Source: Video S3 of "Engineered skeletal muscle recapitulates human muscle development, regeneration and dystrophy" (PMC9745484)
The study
The authors differentiate human pluripotent stem cells into skeletal muscle cells without transgenes or serum, build three-dimensional muscle tissues from them, and study their development, function, injury response and a Duchenne muscular dystrophy model.

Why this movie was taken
It is part of the basic description of engineered skeletal muscle (ESM). Day 22 muscle cells are mixed with collagen type 1 and Matrigel, cast as a ring, and later moved to metal holders that keep the tissue under mechanical load. This ESM had been on holders for 2 weeks. Single view of the ring stretched around two holders; no fluorescent marker is described, so colours are not a reporter. The cell line, frame interval and scale are not given; the frames carry no clock or scale bar.

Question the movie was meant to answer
What, if anything, does the tissue do on its own at this stage of culture?

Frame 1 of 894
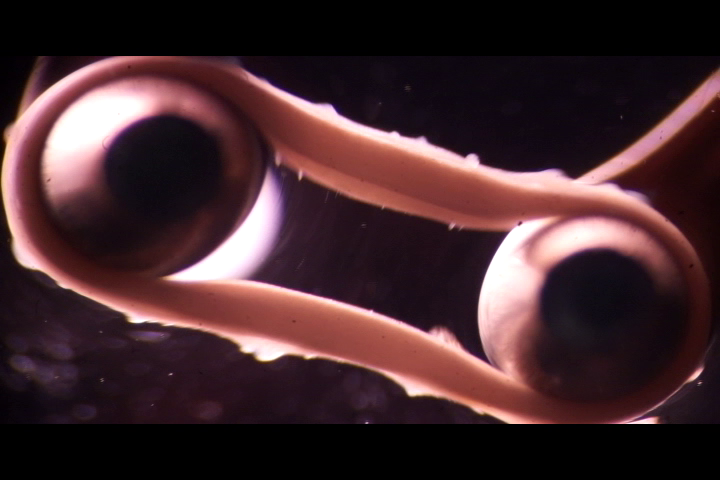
This ring is a human engineered skeletal muscle: muscle cells derived from pluripotent stem cells, embedded in collagen and Matrigel and looped around two holders. In such tissues, myoblasts fuse into multinucleated myotubes that tend to align along the line of tension, while cells pull on the collagen and compact it into a dense cord. The holders stand in for tendons, giving the muscle a load to pull against.

When a myotube membrane depolarises, calcium released from the sarcoplasmic reticulum lets myosin pull on actin and sarcomeres shorten. Mature muscle normally waits for a motor nerve, but cultured myotubes can fire on their own; other bundles made from human pluripotent stem cells begin to contract spontaneously after 10–14 days in differentiation medium [PMC5760720]. The movie asks whether this tissue does so after two weeks on holders, and whether enough fibres act together to move it visibly.

The tissue is intact: both arms are continuous, smooth, dense cords wrapped closely around the holders, so the matrix has consolidated and can carry force between them. Both arms bow slightly inward, perhaps a shape set during compaction. Small protrusions along the surface may be loose matrix or cell outgrowths. Individual myotubes and sarcomeres cannot be resolved, and one still frame cannot separate rest from contraction; the surface protrusions offer landmarks for detecting shortening.

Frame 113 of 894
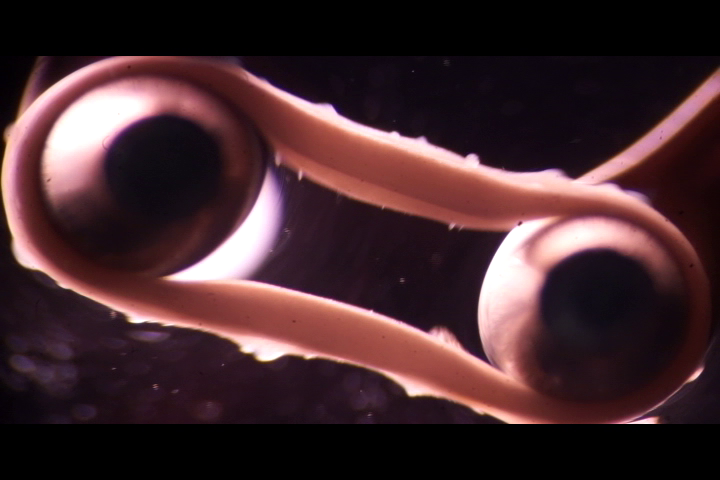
The muscle shows no net shortening and no twitch over this interval. In every second frame the edges of both arms hold their places to within about 0.2% of the cord's width, and the surface protrusions do not move relative to the holders. Particles in the surrounding medium drift steadily past, so fluid is moving around the tissue without displacing the ring.

The unchanged shape fits a ring held at constant length, with passive tension from the compacted collagen and perhaps steady pull from the cells balanced by the holders. It does not prove that the myotubes are silent. Scattered fibres firing out of step could be too weak to move the whole cord, and because the holders are stiff enough not to move, contraction of the whole ring could also raise tension with little shortening. Shifts of the surface protrusions along the arms would therefore be a more sensitive sign than movement of the ends.

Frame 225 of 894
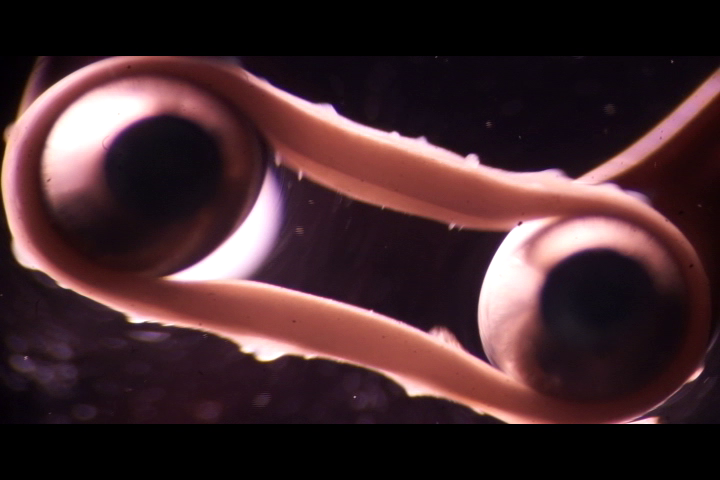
The muscle again stays at constant length. The protrusions along both arms hold their positions relative to the holders in every second frame, so even local shortening balanced by stretch elsewhere along an arm is not apparent. The myotubes are therefore not in a developing contracture, and the collagen cord is not visibly creeping under load.

Brief tissue-wide twitches are absent too at this sampling; asynchronous firing by fibres too few or too weak to strain the matrix remains possible. Particles keep moving through the medium, some fast enough to streak, while the tissue stays still. This flow alone does not visibly deform the cord, so any later coordinated shift of the protrusions would more probably come from the muscle itself.

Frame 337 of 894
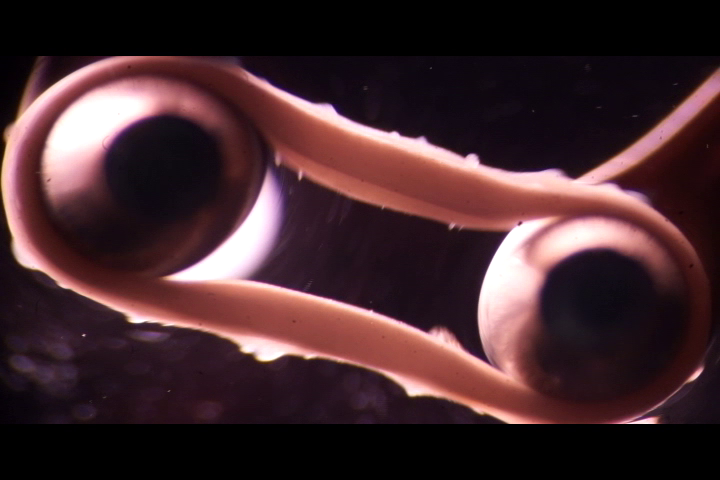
The muscle still shows no contraction: the protrusions and curvature of both arms match in every second frame, with no drift since the start of the movie.

The continued stillness adds something to the earlier notes. If the myotubes were contracting together often, or staying shortened for a good share of the time, the cord would have been displaced in some of these frames. Any activity in this first third of the movie is therefore too small or too scattered to strain the collagen visibly.

Two states remain possible underneath. The myotube membranes may be quiet between bursts, with cytosolic calcium low and few myosin heads cycling. Alternatively, scattered myotubes may be firing out of step, their small forces absorbed by the surrounding matrix and resting neighbours. Shape alone cannot separate these; calcium imaging or a force recording could.

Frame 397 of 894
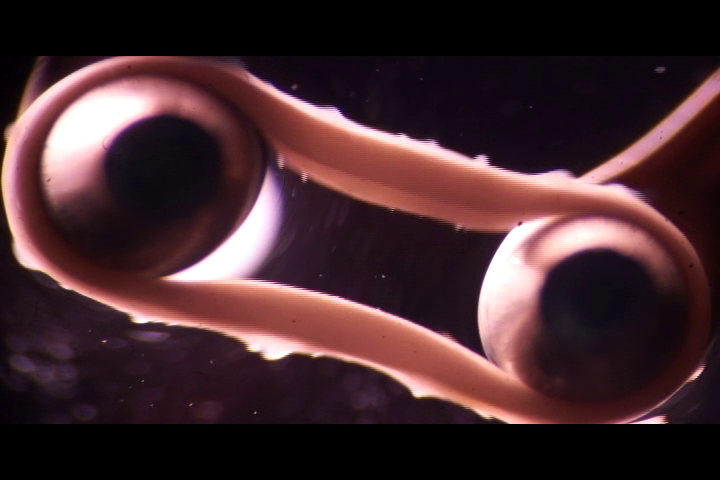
The muscle has now probably twitched. Both arms move together along their length, their surface protrusions carried toward the holder beside the outlying strand by roughly a tenth to a sixth of the cord's width, while the holders and the loop around the opposite one stay almost still. The ring was at rest until about frame 393, and doubled edges, recorded because the video frame combines two instants, show the arms moving fast. Particles in the medium keep drifting steadily, arguing against a bump or surge of fluid.

Simultaneous movement of both arms suggests that many myotubes fired close together, releasing calcium and pulling through the shared collagen. The part of each arm toward the opposite holder is stretched by a few per cent, so the pull probably comes from stronger shortening around the strand-side loop, with weaker or more compliant tissue giving way elsewhere. The frames alone cannot exclude an external stimulus, and relaxation is not yet seen.

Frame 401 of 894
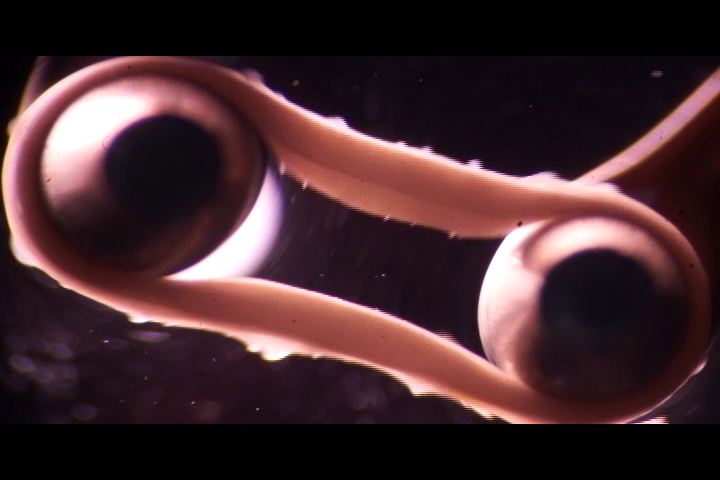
The muscle is still contracting, and the shortening is now concentrated in the upper arm, the one nearer the outlying strand. Its protrusions near that holder reverse and move away from it while those nearer the opposite holder have been carried toward them, so the tissue between them converges by about 8% along the outer edge and 3% along the inner edge. The arm sinks deeper into the gap and thickens slightly. Features on both loops creep round their holders toward this arm, while the lower arm shifts much less.

Convergence from both ends, with tissue drawn in off both loops, points to myotubes in the upper arm actively shortening, somewhat later than those that pulled the ring toward the strand-side holder. Rising tension alone would straighten a cord, but greater shortening along the outer side would bend it inward, as seen. Slackening as early fibres relax could add to the bow, but it would not by itself draw tissue in from both loops. Because the loops are not anchored, the arms can trade length around the holders, so each stretch of tissue works against its neighbours as well as against the holders.

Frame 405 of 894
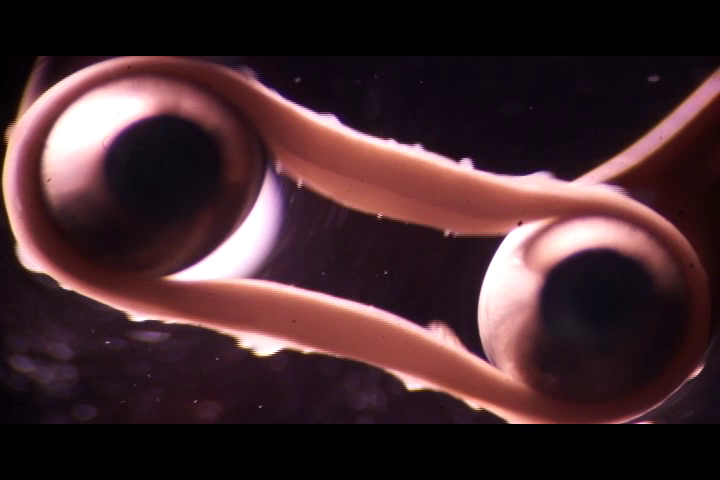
The muscle is still active, and the movement has spread to both arms: each now slides toward the holder opposite the outlying strand, the reverse of the joint shift that began this episode. The lower arm, which lagged before, travels at least as far as the other. A tuft on its inner edge comes out from beside the holder near the strand, so tissue is probably sliding along that holder.

Reversal alone would fit relaxation, with myosin releasing as calcium falls and stretched collagen drawing the cord back. However, both arms have by now passed their resting places, which passive recoil would not readily do. The far loop also reverses and moves toward the lower arm while that arm moves toward the loop, and the half of the lower arm nearest it goes from stretched to shortened by about 4%. Tissue converging there suggests that myotubes near that holder are now shortening and pulling on the rest, a later stage of the same contraction. The upper arm remains shortened but has begun to lengthen again.

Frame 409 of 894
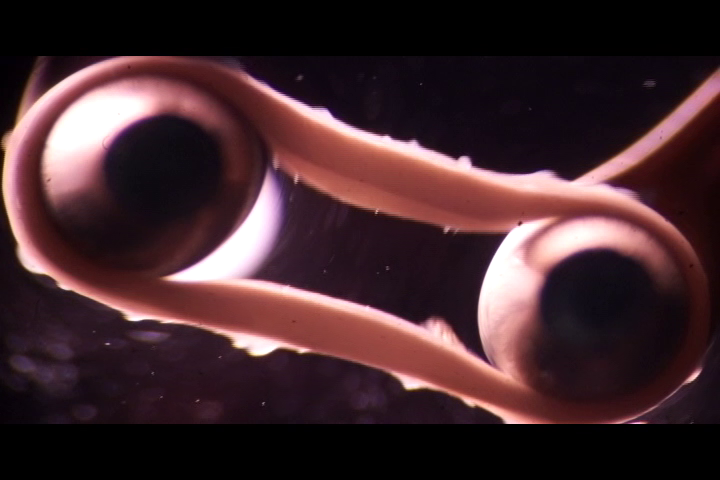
The muscle is still in motion but slowing, and its upper arm (the one nearer the outlying strand) is lifting back out of the gap. That arm's inner-edge protrusions rise outward more than they slide along it, which undoes part of the earlier sinking. The movement is uneven: tissue next to the holder opposite the strand keeps shifting toward it, while protrusions farther along have nearly stopped, so the stretch between them is lengthening and the arm as a whole has almost regained its resting length. The lower arm shifts the same way by a smaller amount, and a tuft on the strand-side loop slips a little toward that arm.

The far half of the lower arm is now shortest, by about 4–5%, while its strand-side half is stretched by about 3%. Myotubes near the far holder are therefore probably still shortening there as those of the upper arm let go, with calcium returning to their sarcoplasmic reticulum. A cord also straightens when its tension rises, so the pull from the far holder and the upper arm's own relaxation would both lift it; the frames cannot divide the lift between them.

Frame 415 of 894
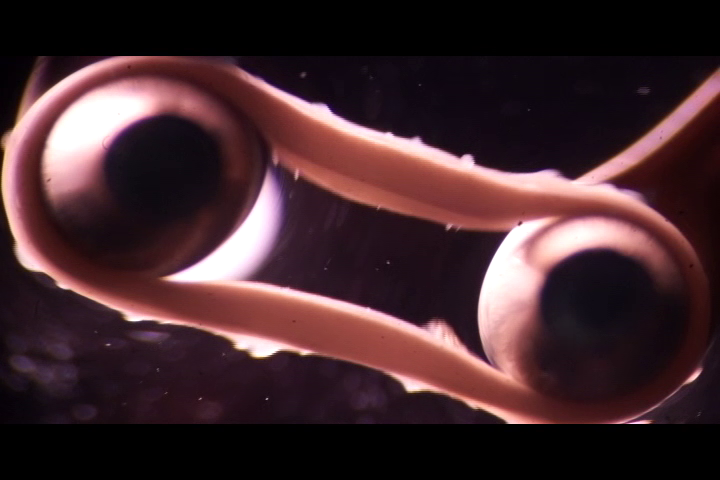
The muscle is still moving, and the slide along its upper arm has reversed again. The arm first lifts further out of the gap, then the lift nearly stops while its middle and strand-side protrusions continue to slip toward the strand-side holder. The protrusion nearest the opposite holder rises but barely slides, so the stretch beside it is lengthening. The lower arm's inner edge shifts slightly outward, so both arms are probably straightening a little.

A soft cord in medium is heavily damped and should not swing back by itself, so the reversal probably reflects a change in muscle force. Myotubes near the far holder may be relaxing as calcium is pumped back into the sarcoplasmic reticulum, letting tissue they had drawn in recoil. Alternatively, fibres toward the strand-side holder may be firing again and stretching that region. The slowing lift fits recoil toward rest, but the repeated reversals keep staggered firing in play; only settling at the resting shape would favour recoil.

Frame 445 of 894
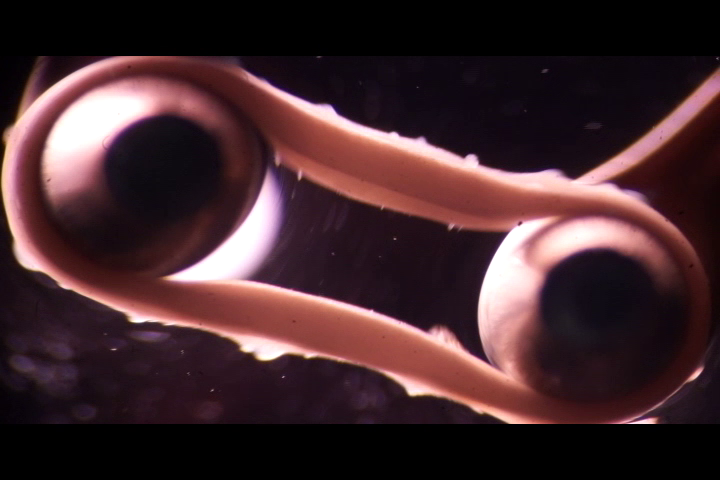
The muscle has come to rest, probably because the burst has ended and the myotubes have relaxed. Both arms complete a quick slide toward the strand-side holder, and the lower arm, still blurred by fast motion at the start, covers most of its distance within the first few frames. After about frame 425, surface protrusions on both arms move only slightly and ever more slowly, while particles keep drifting through the medium.

A fast return that tapers off without swinging back fits damped recoil: calcium is taken back into the sarcoplasmic reticulum, myosin lets go, and stretched collagen restores the cord. The upper arm's tissue near the opposite holder, which had barely slid before, has now followed the rest, so its apparent lengthening was a brief lag. This weakens the idea of renewed firing near the strand-side holder.

The arms now lie within about a tenth of the twitch's excursion from their pre-twitch shape, which makes a sustained contraction unlikely; the loop around the far holder is left slightly further round. Fibres too weak to move the cord may still be firing.

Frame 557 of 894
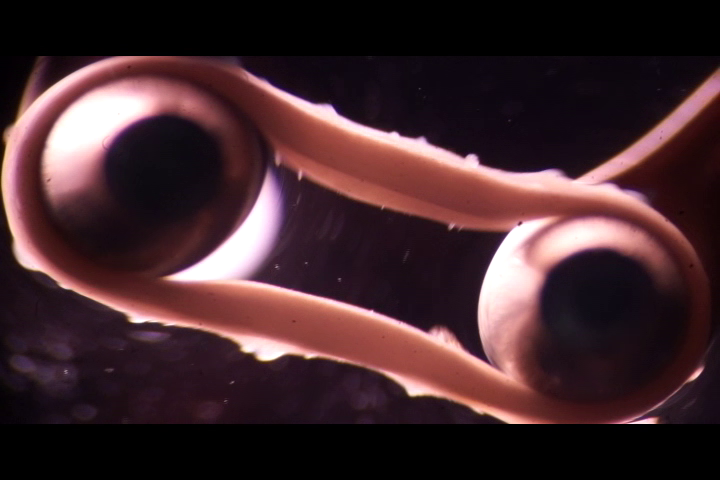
The muscle stays at rest. The protrusions on both arms, the tuft beside the strand-side holder and the curvature of the cord show no sudden shift in any second frame, while particles continue to drift through the medium. What remains is a very slow creep that roughly halves the small offset left by the twitch.

That creep goes toward the pre-twitch shape and slows as it proceeds, as expected of a viscoelastic collagen cord finishing its recovery. A sustained contraction would require calcium to stay high and myosin to keep cycling, and should hold the cord away from rest. Resting myotubes, with passive collagen tension balanced by the holders, explain it more simply.

No second episode occurs here, not even a brief tissue-wide one. Large activity therefore seems intermittent rather than a rapid, steady beat. What sets the pause is not visible: membranes may be quiet, or scattered fibres may be firing too weakly to move the cord.

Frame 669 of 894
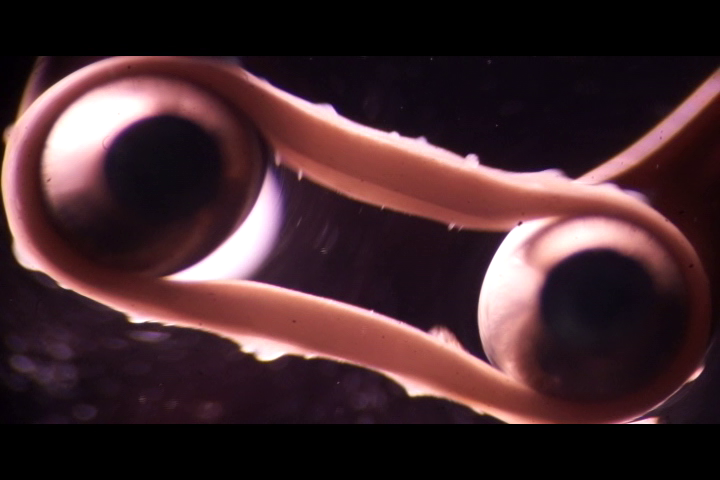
The muscle remains at rest: the protrusions on both arms, the tuft beside the strand-side holder and the bow of the cord hold their places in every second frame, while particles still drift through the medium. The quiet period now far outlasts the burst, so there is no sign so far of a regular train of tissue-wide twitches.

Creep has almost ceased, which suggests that the compacted collagen again carries its passive tension stably, without the cord loosening or slipping further around the holders. Underneath, most myotubes are probably relaxed, with calcium held in the sarcoplasmic reticulum. A new burst would probably need many of them to depolarise close together, which may be infrequent without a motor nerve. With only one burst seen, neither its usual interval nor whether it was truly spontaneous can be judged.

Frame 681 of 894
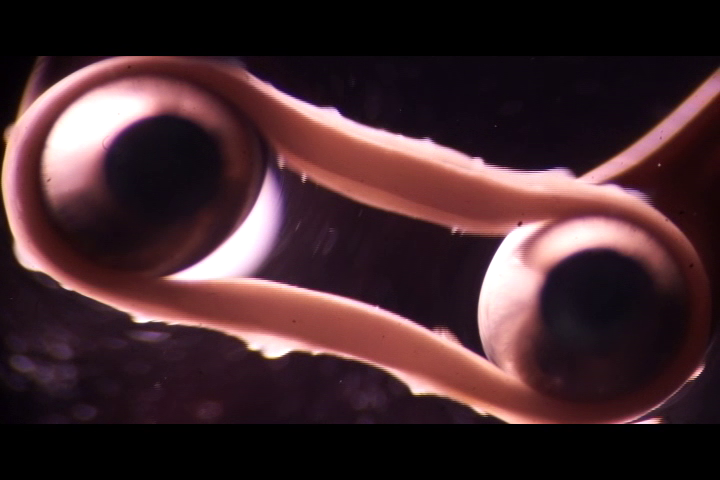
The muscle has probably begun a second twitch. It is still until about frame 677, then both arms move within about four frames, fast enough to double their edges. Surface features on both arms shift toward the strand-side holder, while the lower arm also rises slightly into the gap. By the last moment the lower arm and the strand-side end of the upper arm are slowing, but the middle of the upper arm is still travelling. The holders stay put and particles drift without a surge, so a knock or flow pulse is unlikely.

This repeats the first episode's initial direction, suggesting a lasting imbalance: stronger or better-aligned myotubes toward the strand-side holder, or more compliant tissue toward the other. The abrupt start after a long rest fits near-synchronous depolarisation and calcium release in many myotubes. How they coordinate is not visible; mechanical coupling through collagen moves neighbours but need not make them fire. Recurrence makes activity arising in the tissue more likely, though external stimulation is not excluded. Relaxation has not yet appeared.

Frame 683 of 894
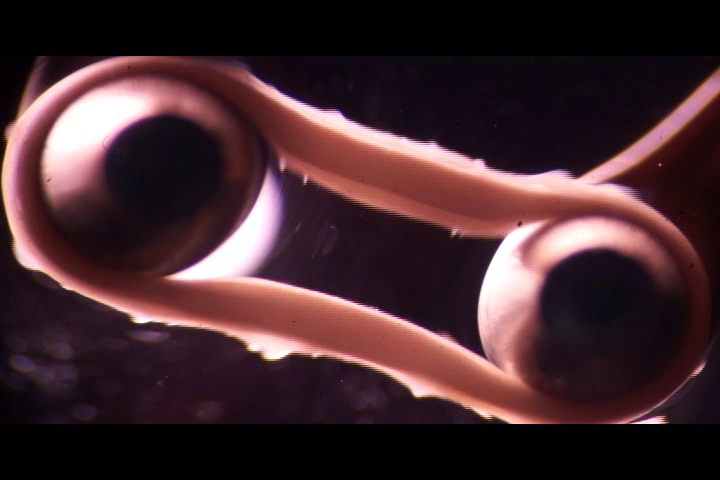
The muscle is still in its second twitch, and its upper arm has begun to shorten. Within two frames its middle and the part nearer the opposite holder slip on toward the strand-side holder, while its strand-side end stops and starts back, so the tissue between them converges by about 6%. The arm sinks a little further into the gap. The lower arm's surface stalls and its inner edge drops back out of the gap, undoing some of its slight rise, while both holders stay still.

The converging ends suggest that myotubes in the strand-side half of the upper arm are shortening, as calcium reaches their myofilaments slightly after those that first pulled the ring toward the strand-side holder. Features on the strand-side loop creep toward this arm, as if drawn by it. One arm bowing inward while the other moves outward shows that force is shared unevenly. Whether fibres in the lower arm are already relaxing or are simply being stretched by the upper arm cannot be told from two frames.

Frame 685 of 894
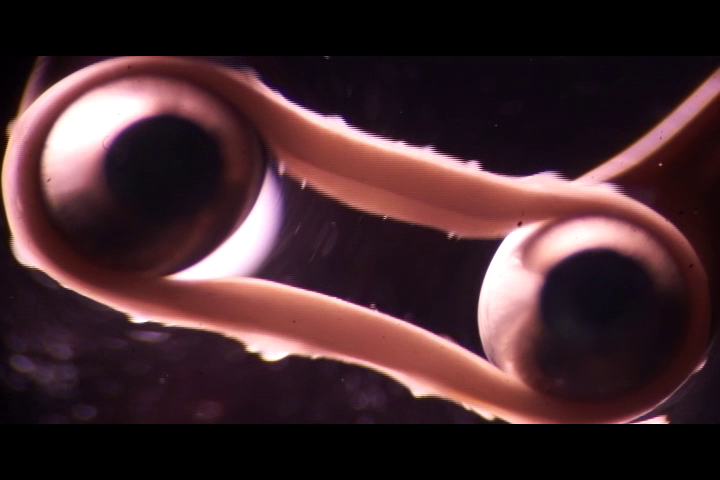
The muscle is still in its second twitch, and shortening now spans its upper arm. Protrusions in that arm's strand-side half slide back toward the opposite holder, while those near the opposite holder barely slide and mainly sink further into the gap, so the arm's outer edge is now about 6% shorter than at rest. Features on both loops creep round their holders toward this arm. The lower arm has nearly stopped and both holders stay still.

This is the order of the first episode: a joint shift toward the strand-side holder, then an upper-arm reversal with inward bowing while the lower arm lags. A repeated sequence suggests that a fixed arrangement of stronger, weaker and later-firing myotubes, or of stiffer and softer matrix, shapes each twitch.

Tissue drawn in from both loops favours active shortening of upper-arm myotubes, more so along the outer side, which would bend the arm inward. Recoil of fibres near the strand-side holder may help release its strand-side end, but slackening alone would not pull both loops toward the arm. The ring has not yet relaxed.

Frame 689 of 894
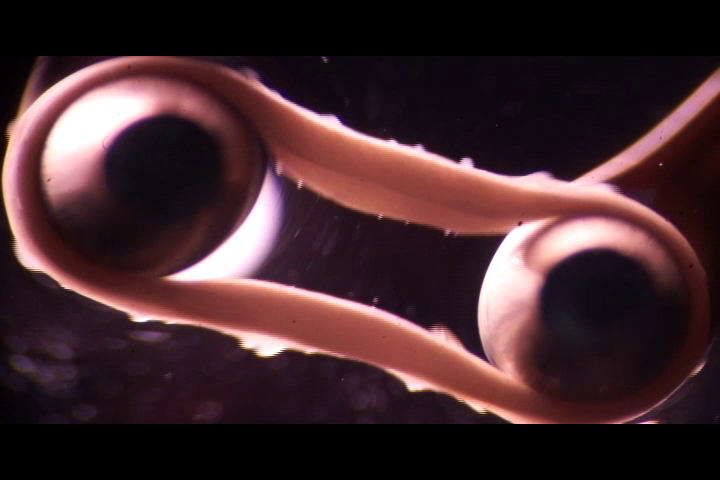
The second twitch has now spread into the lower arm. That arm is nearly still at first, then slides quickly toward the holder opposite the strand, with its edges still doubled at the end. The inner-edge tuft emerges again from beside the strand-side holder, while the lower arm's surface next to the opposite holder hardly moves, so the tissue between is shortening. The upper arm keeps sliding the same way, and its strand-side part begins to lift out of the gap.

This is the first episode's order again, upper arm before lower, which supports a fixed pattern of early and late regions within the ring. Myotubes toward the opposite holder are probably shortening later and drawing tissue through. Recoil after earlier strand-side fibres relax remains possible, but the first episode ended with a slide back toward the strand-side holder. If that was the return to rest, the present slide carries tissue past its resting place, which passive recoil alone would not readily do.

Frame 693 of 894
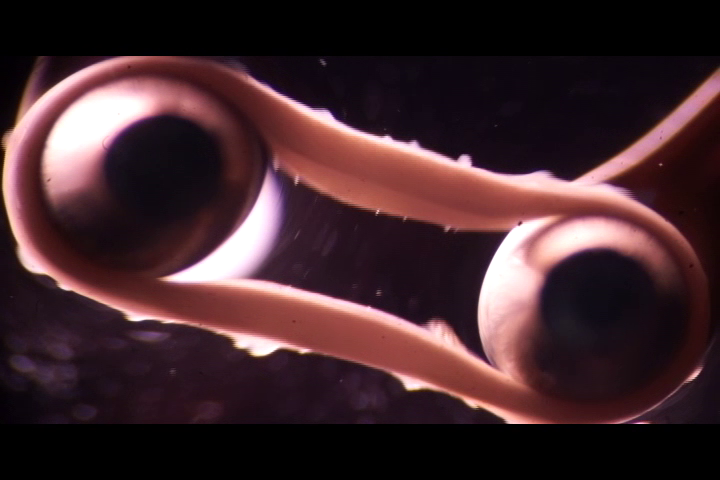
The muscle is still in its second twitch, and the balance of evidence now tips toward active shortening near the holder opposite the strand. Both arms keep sliding toward that holder at a fairly steady pace, while small features on its loop creep round toward the lower arm. Tissue is therefore converging from both sides on the junction between that loop and the lower arm, as it would if myotubes there were pulling with calcium still high.

The upper arm lifts out of the gap along its length, consistent with tension straightening it. Its inner protrusions closest to the strand-side holder rise with almost no slide, while those nearer the opposite holder do both, so the stretch between is probably lengthening passively.

This repeats the first episode's order, again suggesting regional differences built into the ring. Recoil of tissue stretched earlier could contribute, and relaxation is not yet established.

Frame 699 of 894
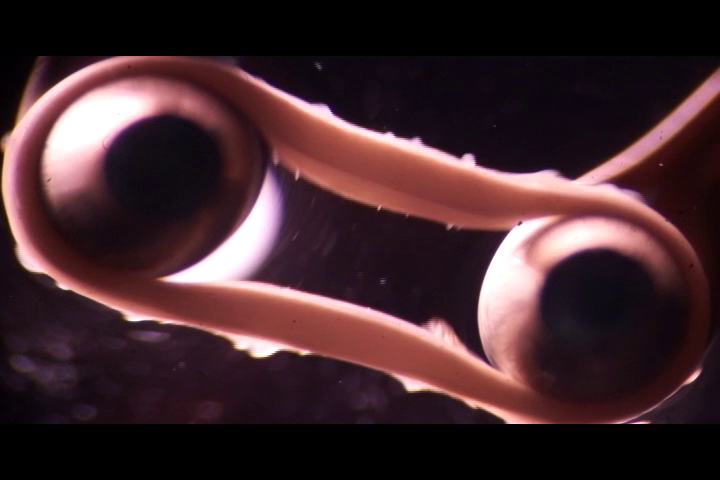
The muscle has probably begun to release its second twitch. Its upper arm first lifts further out of the gap, then the lift nearly stops and the slide reverses: protrusions in the middle now slip toward the strand-side holder, those nearest it slip most, and those beside the opposite holder rise but barely slide. The arm is therefore re-lengthening along its span, while the strand-side loop creeps slightly toward the lower arm, whose own surface has almost stopped.

If myotubes that had been drawing tissue toward the opposite holder are relaxing, as calcium returns to the sarcoplasmic reticulum and myosin detaches, stretched collagen could pull the arm back this way. Fibres shortening around the strand-side loop would look similar.

The first episode passed through this same lift, stall and reversal before a quick slide to rest. That precedent favours recoil, and the repetition strengthens the case for fixed regional differences, but the ring has not yet settled.

